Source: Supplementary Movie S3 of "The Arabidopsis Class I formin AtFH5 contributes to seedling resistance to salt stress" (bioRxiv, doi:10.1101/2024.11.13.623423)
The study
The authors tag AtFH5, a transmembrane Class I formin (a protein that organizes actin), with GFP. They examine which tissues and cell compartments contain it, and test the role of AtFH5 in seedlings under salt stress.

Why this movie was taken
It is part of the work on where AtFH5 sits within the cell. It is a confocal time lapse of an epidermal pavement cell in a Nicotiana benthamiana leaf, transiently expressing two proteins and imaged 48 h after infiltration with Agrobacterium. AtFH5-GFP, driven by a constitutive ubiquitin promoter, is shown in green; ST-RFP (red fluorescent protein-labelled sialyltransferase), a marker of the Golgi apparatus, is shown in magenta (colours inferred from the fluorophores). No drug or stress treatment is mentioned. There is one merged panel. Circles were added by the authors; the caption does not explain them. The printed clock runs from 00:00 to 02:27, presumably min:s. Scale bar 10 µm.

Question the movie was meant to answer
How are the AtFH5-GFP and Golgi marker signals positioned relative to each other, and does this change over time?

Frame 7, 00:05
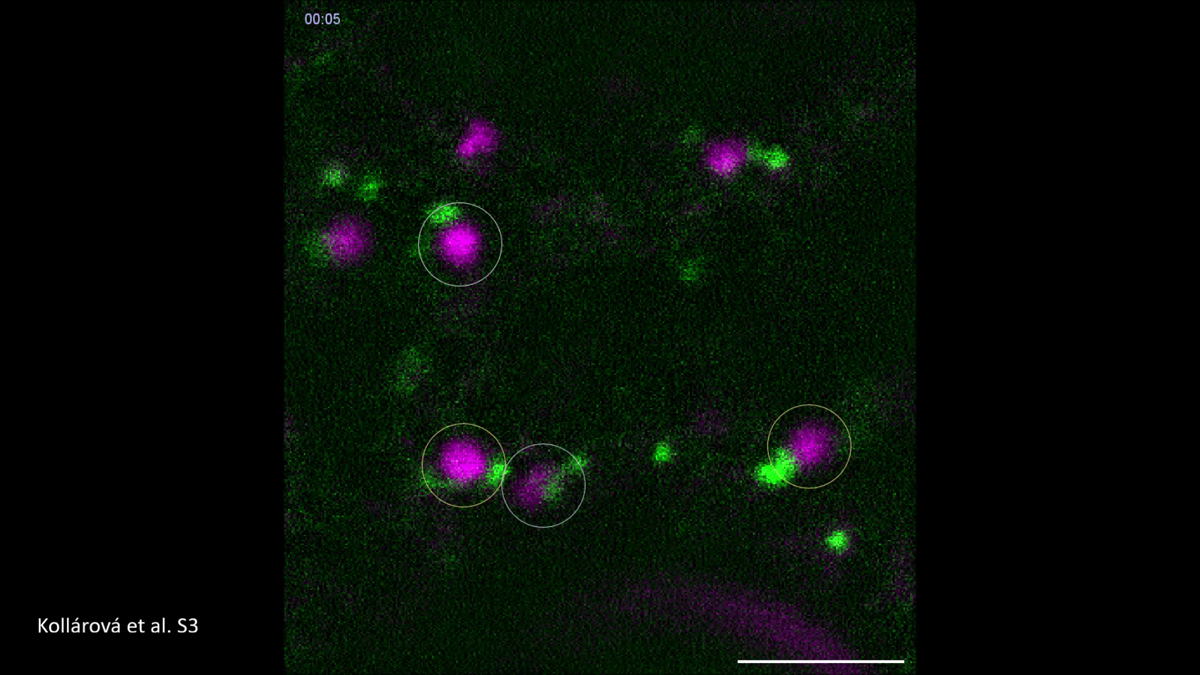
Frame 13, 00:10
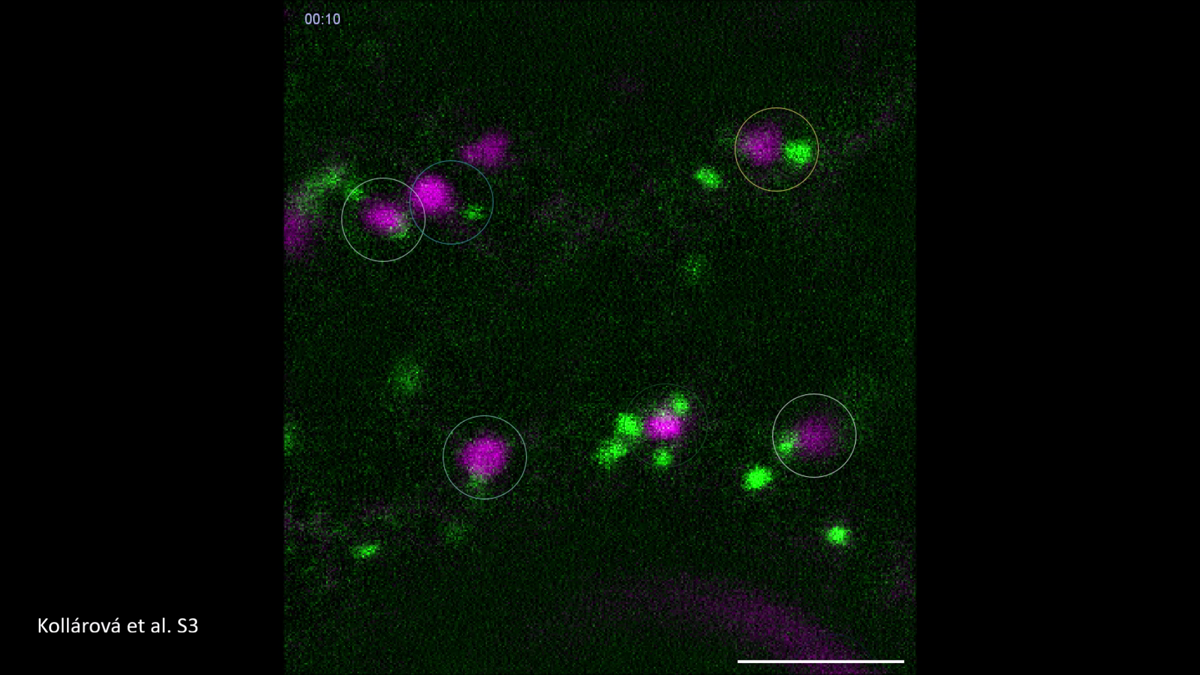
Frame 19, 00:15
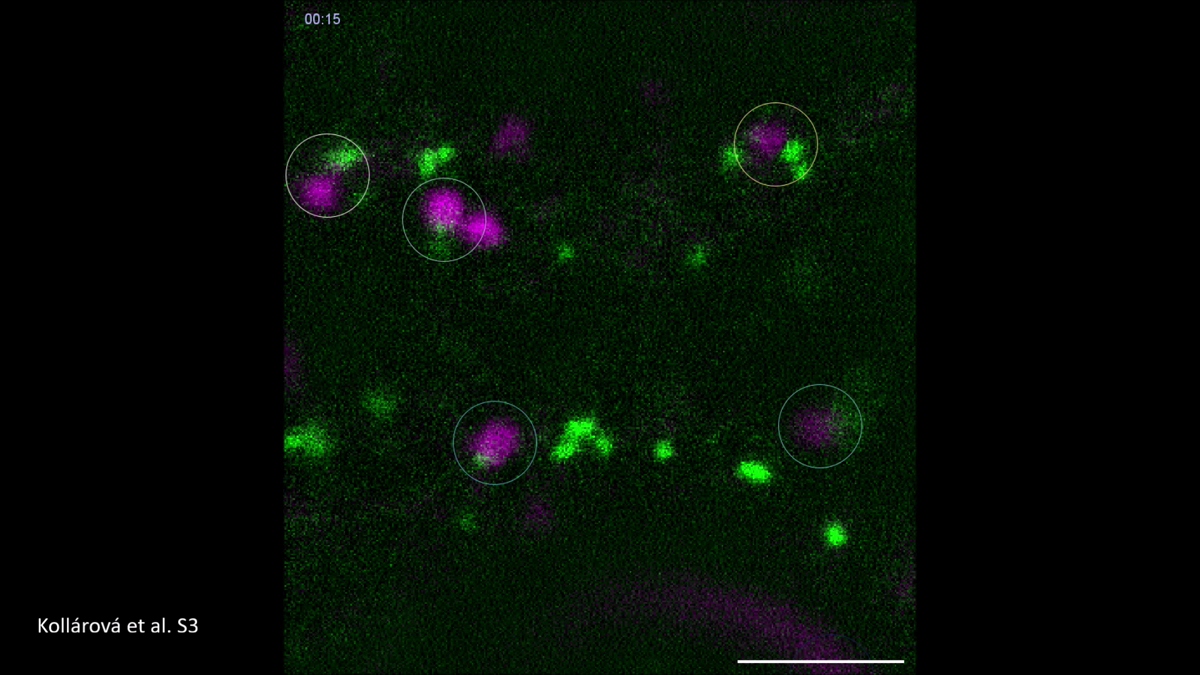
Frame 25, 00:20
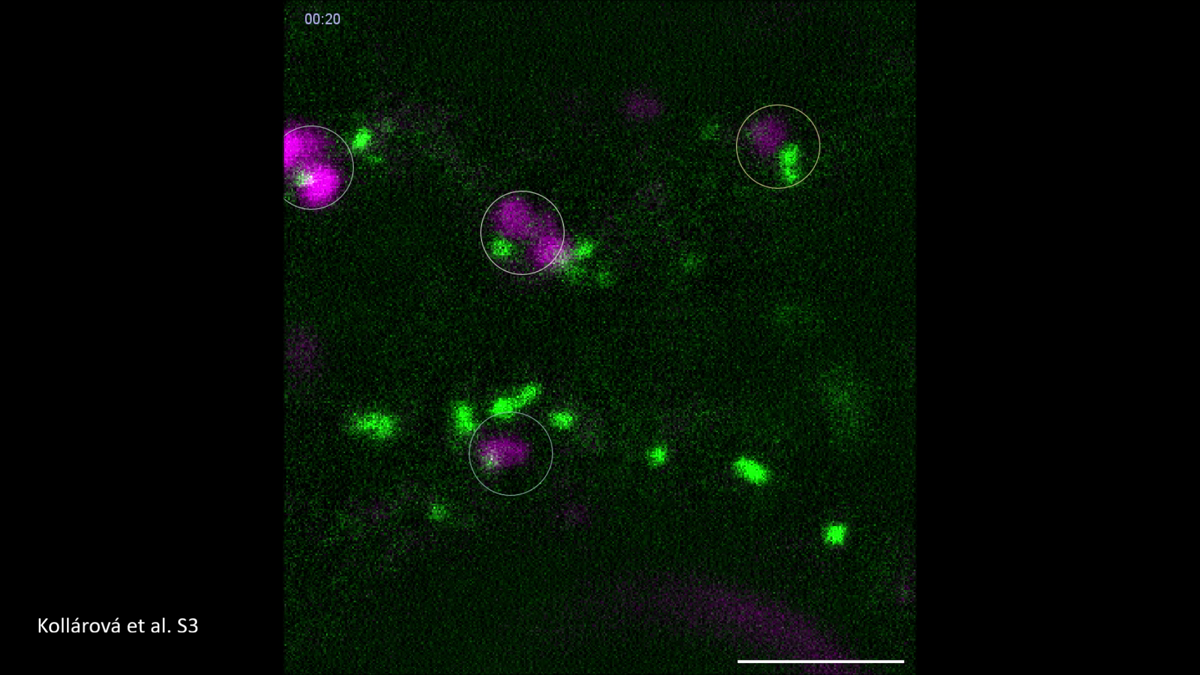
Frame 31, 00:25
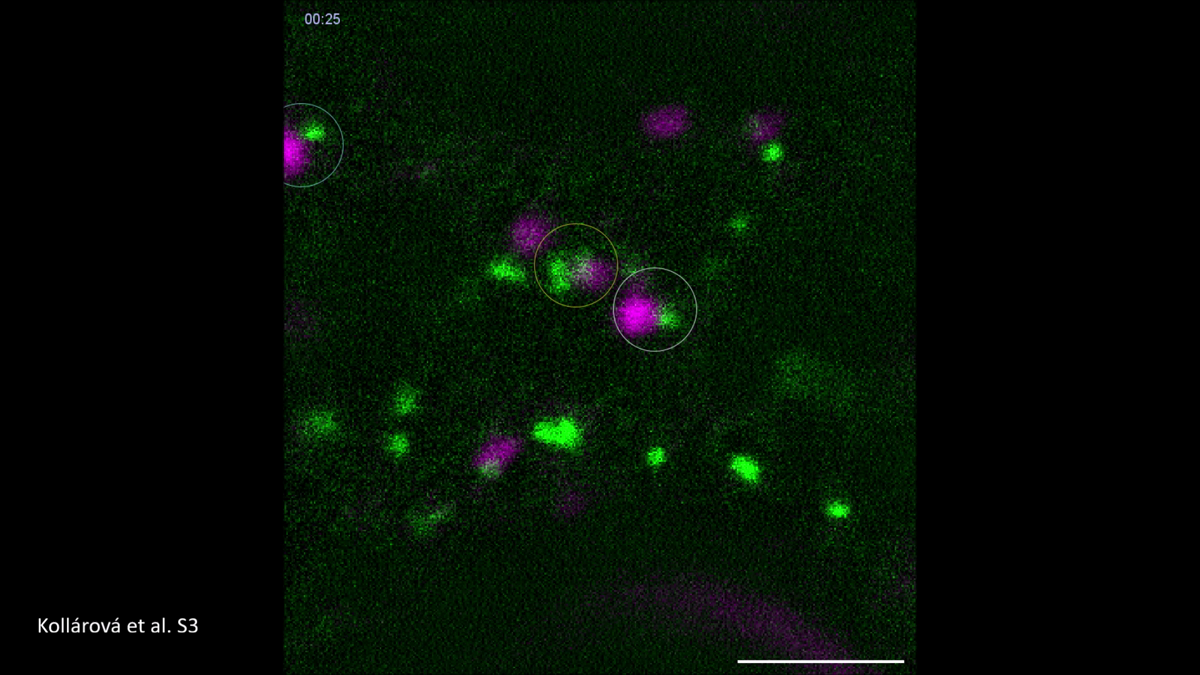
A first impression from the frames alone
A Golgi body appears to visit an anchored AtFH5 punctum and leave, and the punctum stays put. Seen: from 00:05 to 00:35 an AtFH5 punctum is found within about 1.5 µm of one place. At 00:10 a bright Golgi body lies directly above it, with other AtFH5 puncta crowding in. By 00:15 the Golgi and most of the crowd have gone, but a punctum is still at that place. At 00:40 it is absent. Inference: this AtFH5 compartment was held in place for about 30 s, acted as a stopping point for a passing Golgi, and was then released. That reverses the usual picture of a TGN leaving a Golgi. It also weakens the earlier reading that the 00:35 row is a set of carriers on one track, because one member was already parked there. Established: plant Golgi alternate between runs and pauses. A formin that nucleates actin on a parked membrane could in principle affect where they pause, but nothing here tests that.

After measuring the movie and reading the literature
Parked formin spot; Golgi stop not shown
One small AtFH5-labelled spot really does sit almost still for about 25 seconds and a Golgi body appears beside it in a single image, but nothing shows that the Golgi stopped there, and Golgi visits to seven such parked spots were no commoner than chance.

AtFH5 is an actin-organising formin carried on small post-Golgi membranes. The first reader proposed that one such compartment was anchored and served as a stopping point for a passing Golgi body. The stopping cannot be tested here: images are 5 s apart, in one plane, without an actin label. The one test that could be run, whether Golgi visit parked spots more than expected, came out at chance: 2 of 7 spots visited, null 1.76, P 0.54.

What is seen is narrower. The file holds 30 distinct images. In six of six, 00:05-00:30, one AtFH5 punctum stays within 0.63 µm with steady size and brightness; shuffled positions essentially never give so long a track. One compartment parked for about 25 s is well supported. At 00:35 the spot has jumped 1.1 µm, is brighter, and its neighbours relocate, so whether the right end of the 00:35 row is the parked spot is uncertain.

The Golgi appears in one image, its centre 2.0 µm away. No detected Golgi lies within 8.6 µm of that point before, or 9.2 µm after. Another punctum was closer to it. The crowd did not leave with it: spots remain to the left at 00:15 without a Golgi.

Some evidence cuts against our reading. At a second parked spot a Golgi stayed near for three images, although puncta crowd there and one such run is at chance (P 0.51). The visit test needs 5 of 7 for significance, and its positive control passed only for lasting pairs, not visits. Conversely, Golgi near parked spots were re-found 5 s later in 1 of 5 cases, no more than elsewhere (36 of 95 and 23 of 73). The movie and Figure S3 scale bars differ about two-fold, so speeds are unsafe.

Parked AtFH5 spots recur in this movie and in S5. Neighbours stood still at the same time, so quiet cytoplasm is simpler than an anchor. We favour a pausing free TGN or endosome passed by a Golgi (about 75%, inferred).

The paper reports close, non-overlapping association. Figure S3 starts after this event; Figures 4 and 5 show root caps without a Golgi marker. Nearest known is Golgi-released independent TGN (PMC7997971). What is left as new is one AtFH5-labelled spot pausing with one Golgi nearby: an ordinary case.

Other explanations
1. The parked compartment made the Golgi stop. For: proximity in one image; a second parked spot with a Golgi nearby for three images. Against: 2 µm centre distance, no dwell at the named spot, 2 of 7 visits and 1 of 5 retention, both without excess. About 6%.
2. A Golgi released its own TGN puncta, which stayed as the crowd. For: cluster without Golgi at 00:15. Against: the parked punctum precedes the Golgi. About 10%, for the crowd only.
3. Different puncta at the spot in turn. For: 5 s sampling. Against: steady size and brightness, shuffle null near zero. About 5% to 00:30; about 35% at 00:35.
4. Repeated frames: excluded, the seven images differ.
5. Golgi at another depth, overlapping only in projection: not excluded; single plane, and the lower-right Golgi dims in place over 00:05-00:15.
6. Quiet cytoplasm rather than an anchor. Two neighbours (about 753,471 and 835,535) also stay nearly still until about 00:20-00:25. Favoured, not proven.

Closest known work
Nearest: PMC7997971 (opened, passages): Arabidopsis root TGN exists as Golgi-associated and Golgi-released independent forms; release filmed with ST-iRFP and SYP61. Same: TGN spots free of Golgi. Differs: root, release rather than a Golgi coming near a pre-existing spot, no formin. Left as new: only one AtFH5-labelled spot, paused about 25 s, with one Golgi nearby in one image.
PMC6294250 (opened, passages): Golgi-independent TGNs; TGNap1 needed for budding and movement. Differs: no formin, no Golgi pausing.
PMC7322076 (opened, passages): Golgi capture and release free ER exit sites, each about once per 30-40 s. Differs: ERES, fast imaging, Golgi is the capturer.
PMC13680970 (opened, passages): N. benthamiana organelles including Golgi scored as runs and pauses at under 200 ms intervals. Same tissue and motion; no formin or TGN.
PMC5853478 (opened, passages): plant Golgi mobile along actin; it cites the stop-and-go paper PMC59480, not readable here.
PMC6258422 (opened, passages): AtFH5 on plasma membrane and FM4-64 puncta in pollen tubes; loss slows vesicle transport. No Golgi encounter in the passages read.
Searches 15-18, 21, 22, 28, 29 found no report of Golgi stopping at formin-marked endosomes.

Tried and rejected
Repeated-frame artefact: rejected. Chance linking: rejected by the shuffle null. Size and brightness continuity: one object to 00:30, undecided at 00:35. Golgi shape as a motion cue: uninformative. Drift correction from the arc: not used, biased by fading. Encounter enrichment: none at 2.0-3.0 µm (P 0.45-0.74; 0.54 at 2.2 µm). Positive control: failed on visit count, passed on visited images and consecutive visits; it is selected for starting near a Golgi, so it shows sensitivity to lasting pairs only. Retention near parked spots: 1 of 5, no excess. Formin-dependent organelle pausing in print: no match.

